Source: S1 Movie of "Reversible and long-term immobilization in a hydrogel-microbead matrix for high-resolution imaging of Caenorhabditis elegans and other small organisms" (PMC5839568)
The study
The authors test a way of holding live worms for microscopy without anaesthetic. Adult worms are placed between a glass slide and a coverslip in Pluronic F127 (30% w/v), which is liquid when cold and gels at room temperature. Polystyrene beads mixed into the gel act as spacers and set how far the worm is compressed.

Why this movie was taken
It is the head-region recording in a set that also covers other parts of the body. The worm carries Pmyo-3::mito::GFP (strain SJ4103), so green marks mitochondria in body wall muscle cells; the pharynx itself is not the labelled tissue, although the frame is labelled "Pharynx". Mounted with 30 µm beads; fluorescence imaging, 63x objective, single panel. The caption gives 5 s intervals; the printed clock (hours:minutes) runs from 00:00 to 00:34. The file has fewer frames than 5 s spacing would give, so the spacing between file frames is uncertain. Scale bar 20 µm.

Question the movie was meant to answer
How much, if at all, do the head and its labelled mitochondria move during the recording, and does this differ between places or times?

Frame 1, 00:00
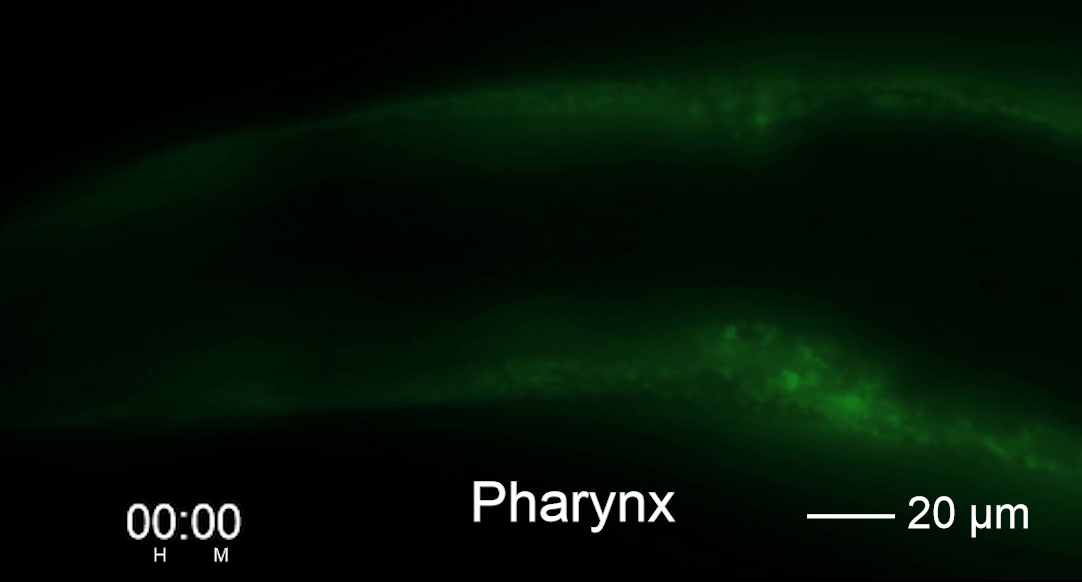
The head of an adult worm is held in gelled Pluronic, with its body wall muscles revealed by GFP targeted to their mitochondria. In C. elegans these muscles run lengthwise in four quadrants beneath the hypodermis. Each mononucleate cell has a contractile layer facing the body wall and a belly holding the nucleus and many mitochondria, which supply ATP for contraction. Motor neurons drive opposing quadrants to bend the head, while the pharynx pumps with its own separate muscle. Because no anaesthetic is used, both can in principle still act, so the test is whether gel and bead-set compression hold the tissue still against them.

Here two labelled muscle bands flank a dark core where the unlabelled pharynx lies; the body tapers toward what is probably the nose. Mitochondria resolve as grains and short clumps best in the thickened part of one band, where some curve around a small dark oval, probably a nucleus in a muscle belly. Elsewhere they blur together, mostly because those cells lie out of focus, so weak signal there need not mean fewer mitochondria. The head is gently curved, but one frame cannot show whether that is active bending or the pose in which it was trapped. The resolved clumps and a bright spot in the opposite band can serve as landmarks for later movement.

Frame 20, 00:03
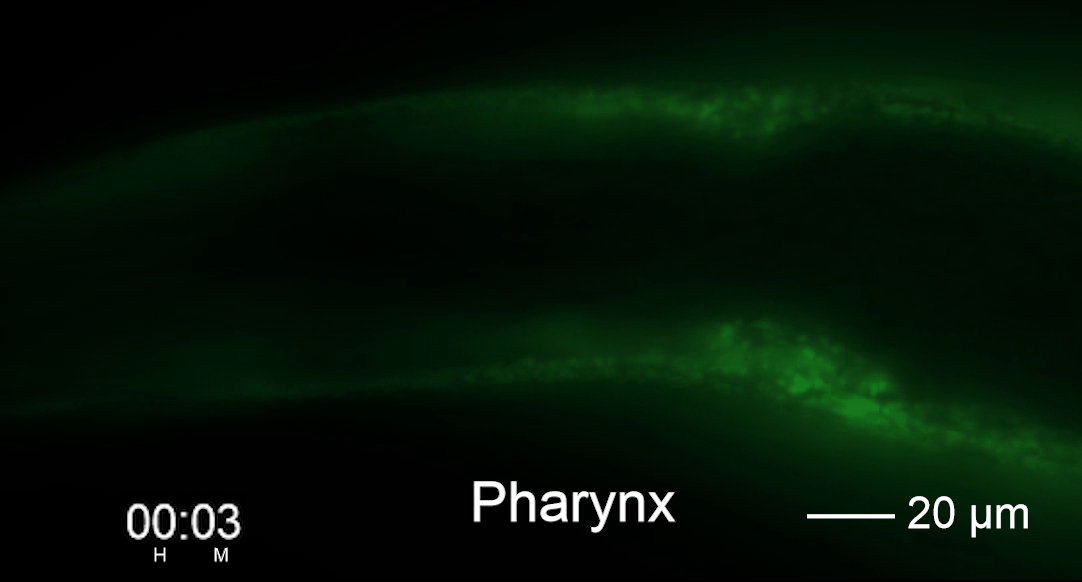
The head is held but not perfectly still: over about three minutes its anterior part creeps toward the convex side, slightly straightening the curve, while its muscles begin to slip back from the presumed nose. Both edges of the tapering end shift sideways by roughly 3–4 µm. Mitochondrial clumps in the convex-side band, and those in the forward part of the opposite band, move backward by about 3–5 µm, yet those in the thickened part move only about 1 µm and keep much the same arrangement. This uneven movement argues against stage drift alone.

Most of the shift builds gradually, so slow relaxation of muscle tone or of the gel around the worm is plausible. Twice in the second half, however, the convex-side clumps jog about 1.5 µm toward the nose and return by the next frame, without a matching jog of the thickened muscle; a small muscle twitch could do this. No full bend is seen.

More mitochondrial grains become distinct in both bands, especially around the landmark spot in the opposite band. Slight rolling or axial movement has probably brought these muscle cells into focus, so this is not good evidence that mitochondria multiplied or were transported there. The pharynx is unlabelled, so its pumping cannot be judged here.

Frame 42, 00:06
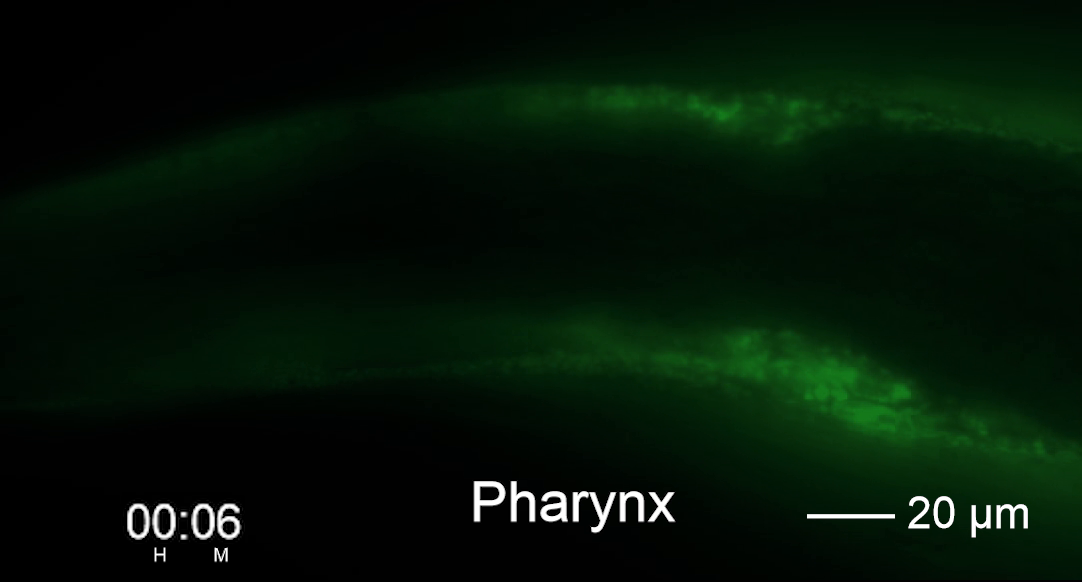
The labelled muscles on both sides slide together away from the presumed nose, by roughly 4–6 µm along the body, continuing the slip that began by 00:03. Most of this shift is complete by about 00:04; afterward the clumps hover near their new positions, with back-and-forth changes of up to about 2 µm. Because opposing bands move in the same direction by similar amounts, a one-sided contraction that bends the head is unlikely. Slight retraction of the worm within the gel, or bilateral muscle shortening, could explain this, but stage drift is also possible. The anterior tissue is too blurred to show well whether the nose moved equally.

The tapering end no longer creeps toward the convex side: its convex edge returns inward by about 4 µm by roughly 00:05, undoing the earlier shift, while the concave edge stays in or moves slightly farther in. A narrower part of the taper sliding into view would do this, which fits retraction. Mitochondrial clumps are carried along in broadly the same order, consistent with bulk tissue movement rather than transport within cells. Some grains sharpen and others blur, probably because slight tilt or rolling brings different muscle layers into focus.

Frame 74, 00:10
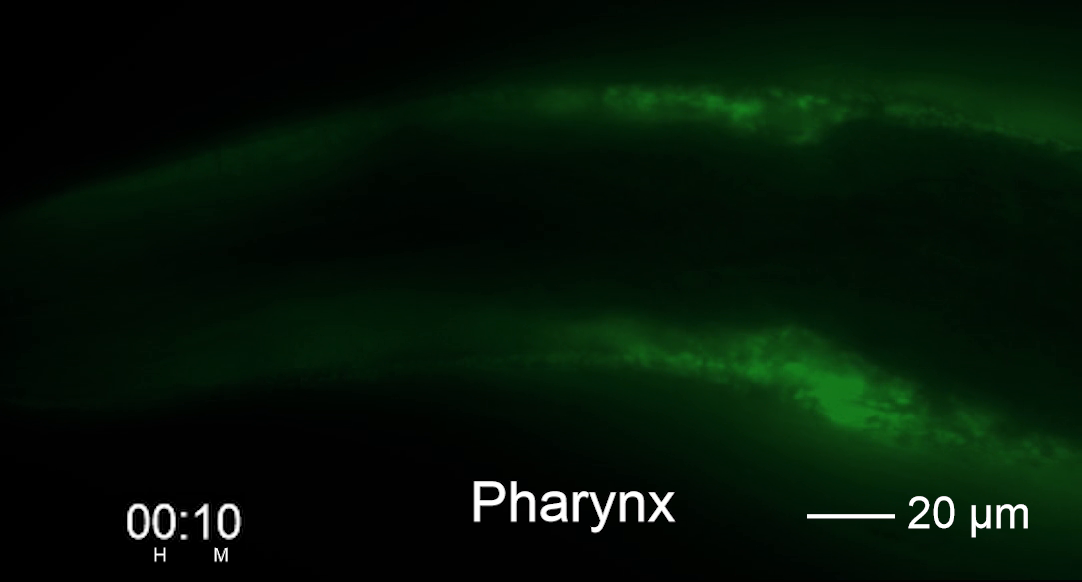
The head resumes slow backward creep, away from the presumed nose, but a brief jerk of the convex side interrupts it. Mitochondrial clumps in the convex-side muscle overshoot backward by up to 4 µm around 00:06, slip back by 00:07, then shift again from about 00:08, ending some 3–4 µm farther from the nose. Those in the thickened opposite band move only about 2 µm, and those just ahead of it about 3–4 µm. This difference makes pure stage drift less likely and suggests slight rotation, shear or local deformation added to axial sliding.

At 00:08 the convex-side clumps lurch about 3 µm backward in a single frame and return by the next, and the convex edge nearer the nose lurches with them, while the thickened band barely moves. A one-sided movement this quick fits a twitch of convex-side muscle better than gel creep or a jolt to the stage. No full bend cycle follows.

Nearer the nose, the convex edge moves inward by about 2 µm. Withdrawal would bring a narrower part of the tapering head into view, so this supports retraction within the gel, but slight re-bending or rolling could look similar.

In the thickened band, mitochondria merge into a brighter patch, separate again, then merge once more. Changing focus, with clipping of the brightest signal, probably explains this better than mitochondrial fusion.

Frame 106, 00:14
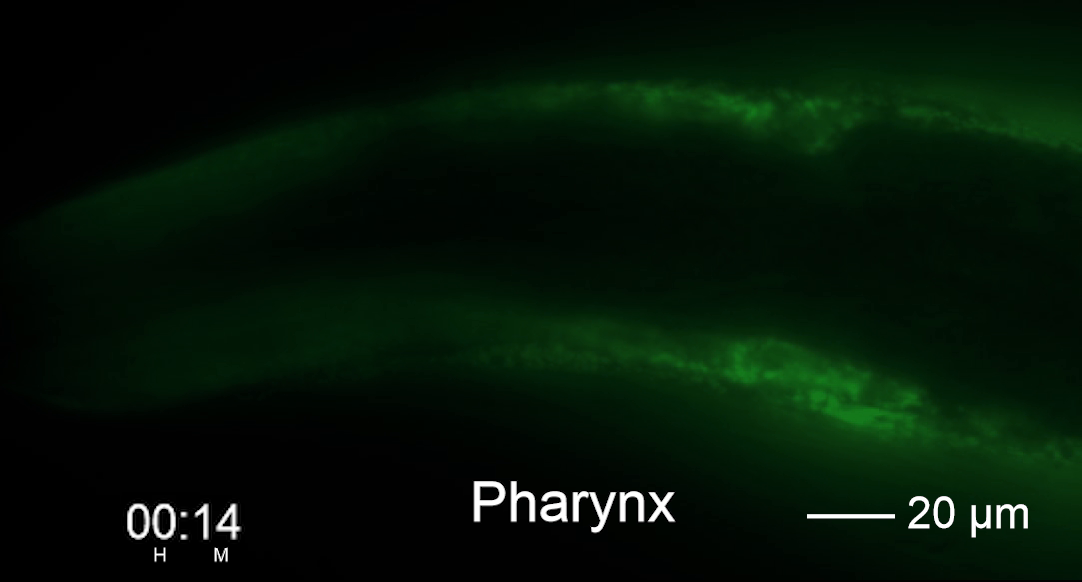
The head's slow backward creep fades, and its two muscle bands now end displaced in opposite directions. Mitochondrial clumps in the convex-side muscle finish about 2–3 µm farther from the presumed nose, while the thickened band eases about 3 µm toward it, mostly before 00:12. Stage drift or withdrawal of a rigid head could not do this, so roll or shear within the gel is likely. The tapering end also retreats a few micrometres, and its faint anterior limit begins to enter view late in the interval.

The movement is not all gradual. At about 00:13 the convex-side clumps and the convex edge nearer the nose step back about 2 µm in one frame, with little response from the thickened band; within half a minute the edge steps forward again by a similar amount, then back once more. Such small, quick steps suggest weak muscle activity, though slip within the gel is possible. No bend cycle appears.

In the thickened band, the merged bright patch resolves by about 00:12 into separate mitochondria, some outlining a dark oval that is probably a nucleus. The pattern then persists while the tissue moves little. Reappearance of individual mitochondria without visible travel supports refocusing through slight rolling or tilt, rather than fission or a change in mitochondrial number.

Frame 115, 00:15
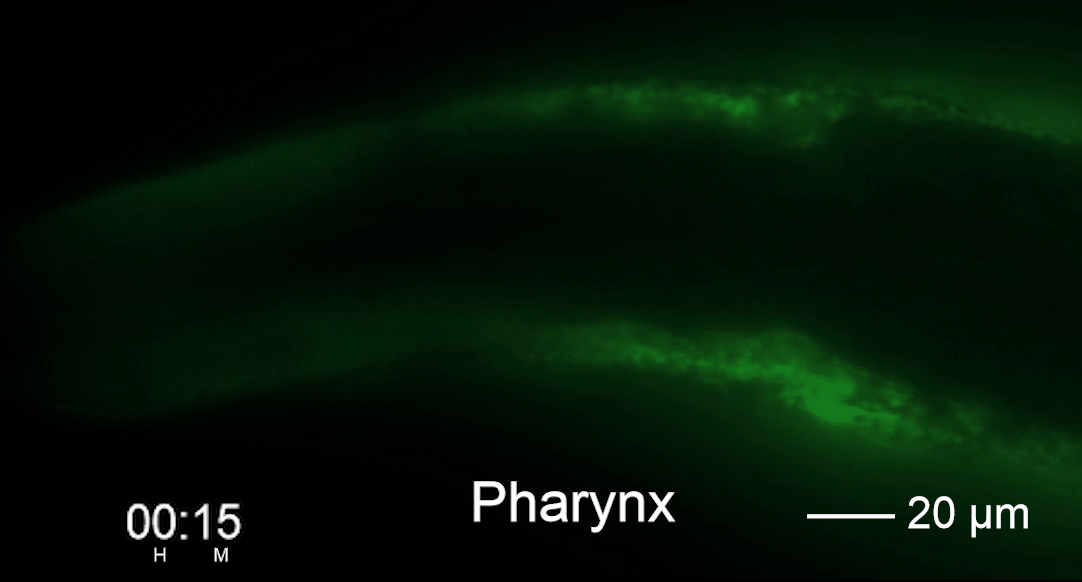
The head muscles briefly reverse their creep. Mitochondrial clumps on the convex side, including the inward-projecting group, shift roughly 3–4 µm toward the presumed nose, mostly in the first part of the interval, then hold. The thickened band stays nearly in place. The faint anterior limit does the opposite of the clumps: it slips back about 4–6 µm, then darts forward 3–4 µm within the final frame, ending close to where it began. Sliding of the whole head or stage drift alone explains this poorly. Slight rolling or local muscle deformation is more likely.

The tip's slow retreat and sudden return resemble gradual bilateral shortening of anterior muscle that is abruptly released, letting the cuticle and body pressure re-extend the head. Elastic release of the gel could look the same, and no bend cycle appears.

In the thickened band, mitochondria outlining the probable nucleus lose their separation as the oval fades and a dense bright patch forms nearby. Neighbouring mitochondria blur or sharpen too, favouring a new focal plane through the muscle belly over fusion or clustering. Apparent movement of this patch is therefore unreliable.

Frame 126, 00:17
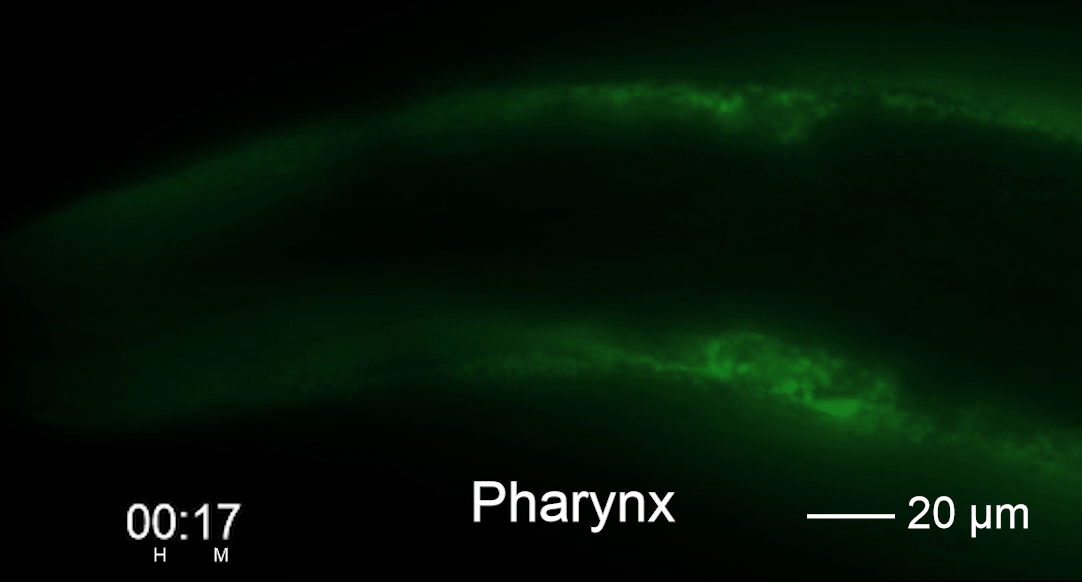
The head keeps easing toward the presumed nose, extending the reversal that began at 00:15, but now with abrupt jerks. Mitochondrial clumps in the convex-side muscle end about 3 µm farther forward, and the faint anterior limit advances by about 4 µm, while the concave edge of the tapering end shifts outward by a few micrometres. Because the tip takes part this time, forward sliding of the whole head fits better than in the last interval.

At about 00:16 the tip darts forward roughly 3 µm in one frame, and in the next the convex-side clumps jump about 3 µm backward before resuming their forward drift. Parts of the head moving quickly in opposite directions point to a muscle twitch or a slip in the gel, not to stage drift. No full bend cycle follows.

The thickened muscle band does not move as one piece. Its inward bulge shifts farther, by about 6 µm, nearly all after 00:16, while the brightest patch below it advances only about 3 µm. From about midway through, that broad patch breaks into separate mitochondria, and others outline a rounded, dimmer area in the bulge, probably around a nucleus. Slight rolling through the muscle belly explains both better than mitochondrial fission or transport.

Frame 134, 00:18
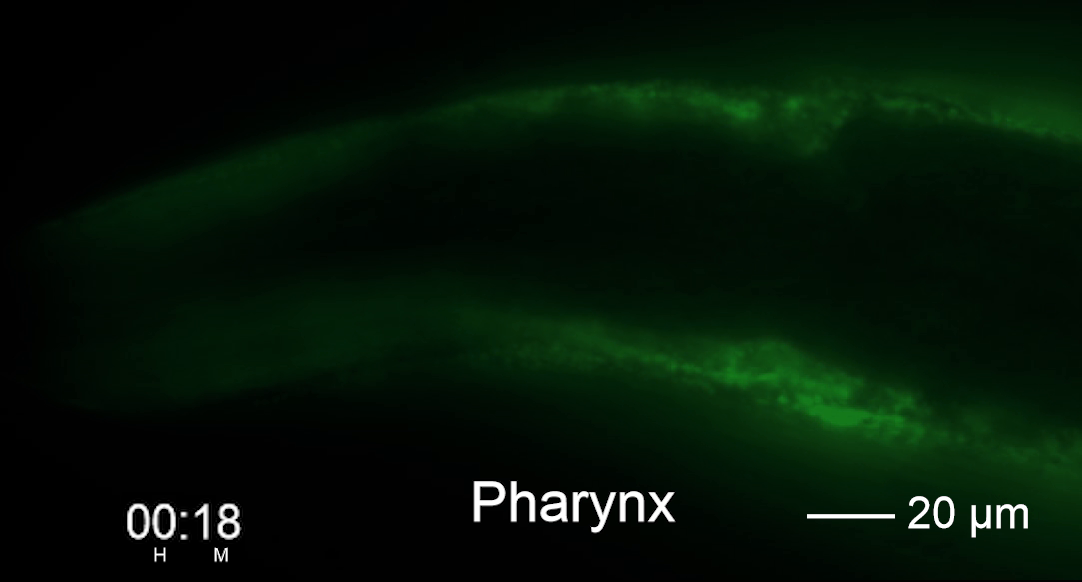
The head reverses again and withdraws from the presumed nose, ending the forward easing seen to 00:17. Little moves at first beyond another micrometre forward; then both muscle bands slide back in the second half of about a minute, leaving mitochondrial clumps on the convex side about 3–4 µm back and slightly inward, and the opposite band's bulge about 4 µm back. The final frame alone carries the convex-side clumps 2.5–3 µm and the tip 3–4 µm, so the withdrawal ends in a quick jerk. Gel creep alone would hardly move this fast, and a contraction shared by both sides is plausible.

Near the nose the concave edge moves inward by about 5 µm, while farther back the muscles shift backward and toward the concave side. A curved head sliding along its own arc would do this, so plain stage drift fits poorly. The faint anterior limit retreats farther, by about 8 µm. Bilateral shortening of anterior muscle could add to the slide.

As the slide quickens, mitochondria around the probable nucleus blur and the patch below becomes denser, again favouring roll or tilt over mitochondrial fusion. Repeated reversals weaken one-way gel relaxation as the sole driver.

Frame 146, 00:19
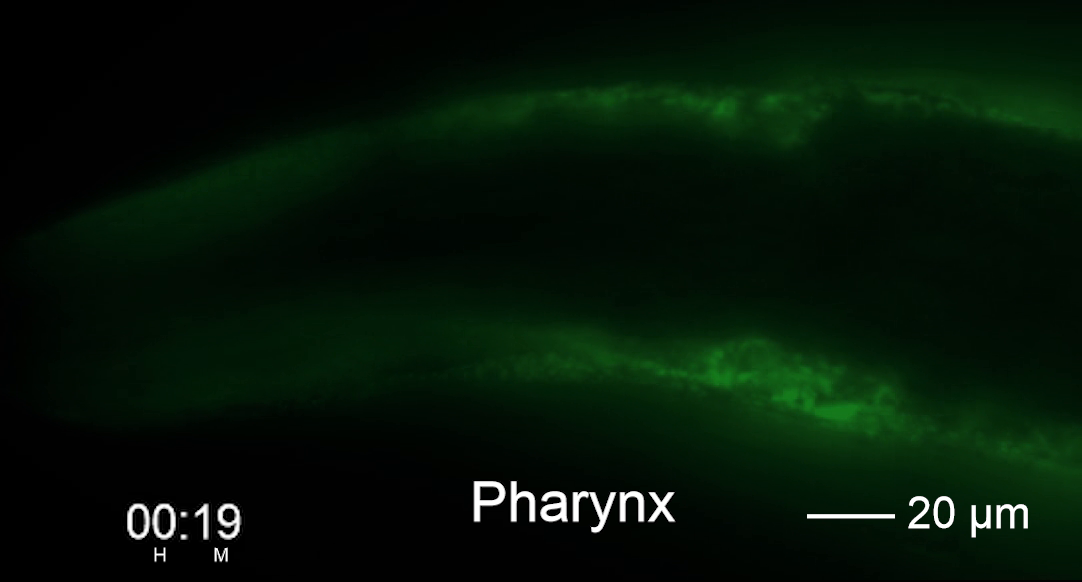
The head reverses once more toward the presumed nose, and its tip goes in sudden darts rather than a smooth slide. The backward slide first runs on by about a micrometre and stalls. At about 00:18 the faint anterior limit jumps forward some 5 µm in a single frame, slips back by a few micrometres, and at 00:19 jumps again by about 5–6 µm, then partly returns, for a net advance of roughly 3–5 µm. Convex-side mitochondrial clumps move forward about 5 µm, mostly between the two darts. The thickened band's bulge lags and covers nearly 3 of its 4 µm with the second dart.

Darts this quick are not gel creep, and their unequal size in tip and muscle is not stage drift. Body wall muscle can only shorten, so a forward dart may be re-extension of the head as shared muscle tension lets go, though a push from the body behind is possible. The staggered start of the two bands suggests slight roll or shear as well. No bend cycle appears.

As the bulge advances, mitochondria outlining the probable nucleus sharpen again and the dense patch below separates into clumps. This pattern resolved with the forward slide at 00:17 and blurred with the withdrawal at 00:18, which strengthens the case for reversible tilt through the muscle belly over fusion and fission.

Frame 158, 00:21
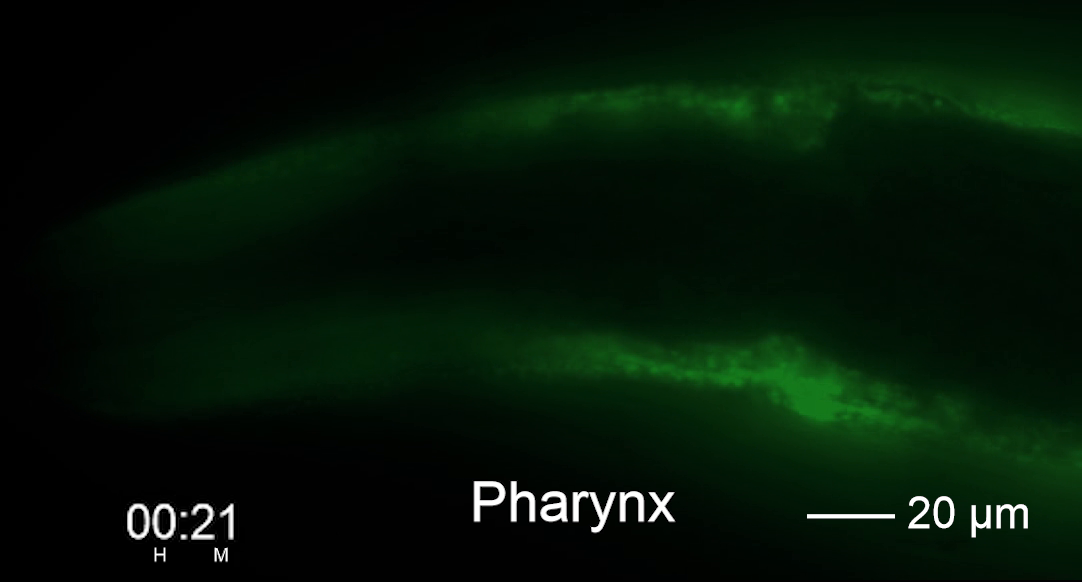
The head withdraws again from the presumed nose, but only after another quick forward dart, and this time the muscle tilts before it slides. The faint anterior limit first lurches back about 3 µm, then darts forward by 3–4 µm before 00:20, carrying the thickened band's bulge about 2 µm. The convex-side mitochondrial clumps ease forward by perhaps 2 µm and hold. While they hold, around 00:20, mitochondria around the probable nucleus in the thickened band begin to lose their outlines and the patch beside it grows denser.

The tip then leads the withdrawal: it creeps back some 7 µm over the next minute. The bands follow near 00:21, the convex-side clumps by 4–6 µm from their most forward point, about half of it in the final frame, and the bulge by about 3 µm. A tip that retreats farther than the muscle behind it suggests that the anterior head shortens as well as slides.

This refines the earlier pairing of blur with withdrawal: tilt and sliding often accompany each other but need not start together. The dense patch ends nearer the nose although its band slid the other way, and mitochondria farther forward in that band brighten. Different parts of the muscle probably came into focus, rather than mitochondria clustering or travelling. Muscle activity against elastic gel remains plausible, with passive gel movement contributing; no bend cycle appears.

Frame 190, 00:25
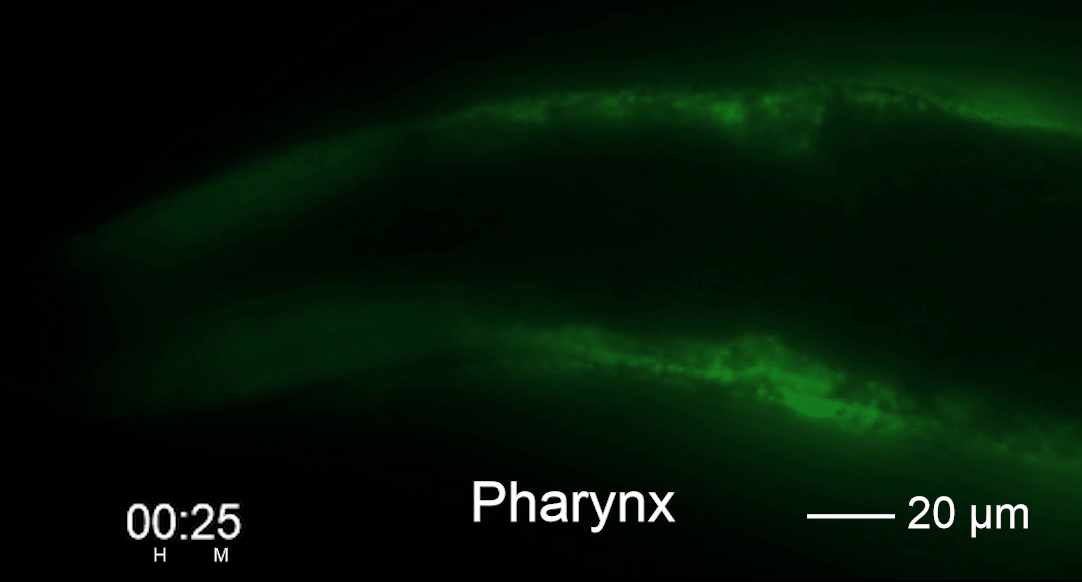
The head settles into a repeated pattern: its tip withdraws slowly, then darts forward, while the muscles behind tilt and slide on their own schedule. Forward darts of about 4–6 µm, each within one frame, come at 00:22 and 00:24, with a smaller one between. After the first, the tip retreats about 10 µm over roughly two minutes before the last dart sends it forward, and it ends 2–3 µm behind its starting position.

Convex-side mitochondrial clumps drift back about 2 µm and hold. They then step forward about 3 µm in single frames at about 00:23 and again at 00:24, drifting back between, and end about 2 µm nearer the nose. The thickened band's bulge moves forward about 2 µm by 00:22, returns, then joins the late forward shift to end about 3 µm ahead. Steps that do not coincide in tip and bands argue against stage drift. Slow bilateral shortening followed by sudden release could drive the tip, with roll or shear in the gel adding the rest.

Mitochondria around the probable nucleus sharpen by 00:22 while the convex-side clumps hold back, then blur and partly resolve again by 00:25. Focus through the muscle belly thus does not depend simply on slide direction, supporting tilt over fusion or fission. From about 00:23 the convex edge near the nose lies inward by several micrometres, consistent with the narrower, withdrawn tip; no full bend cycle appears.

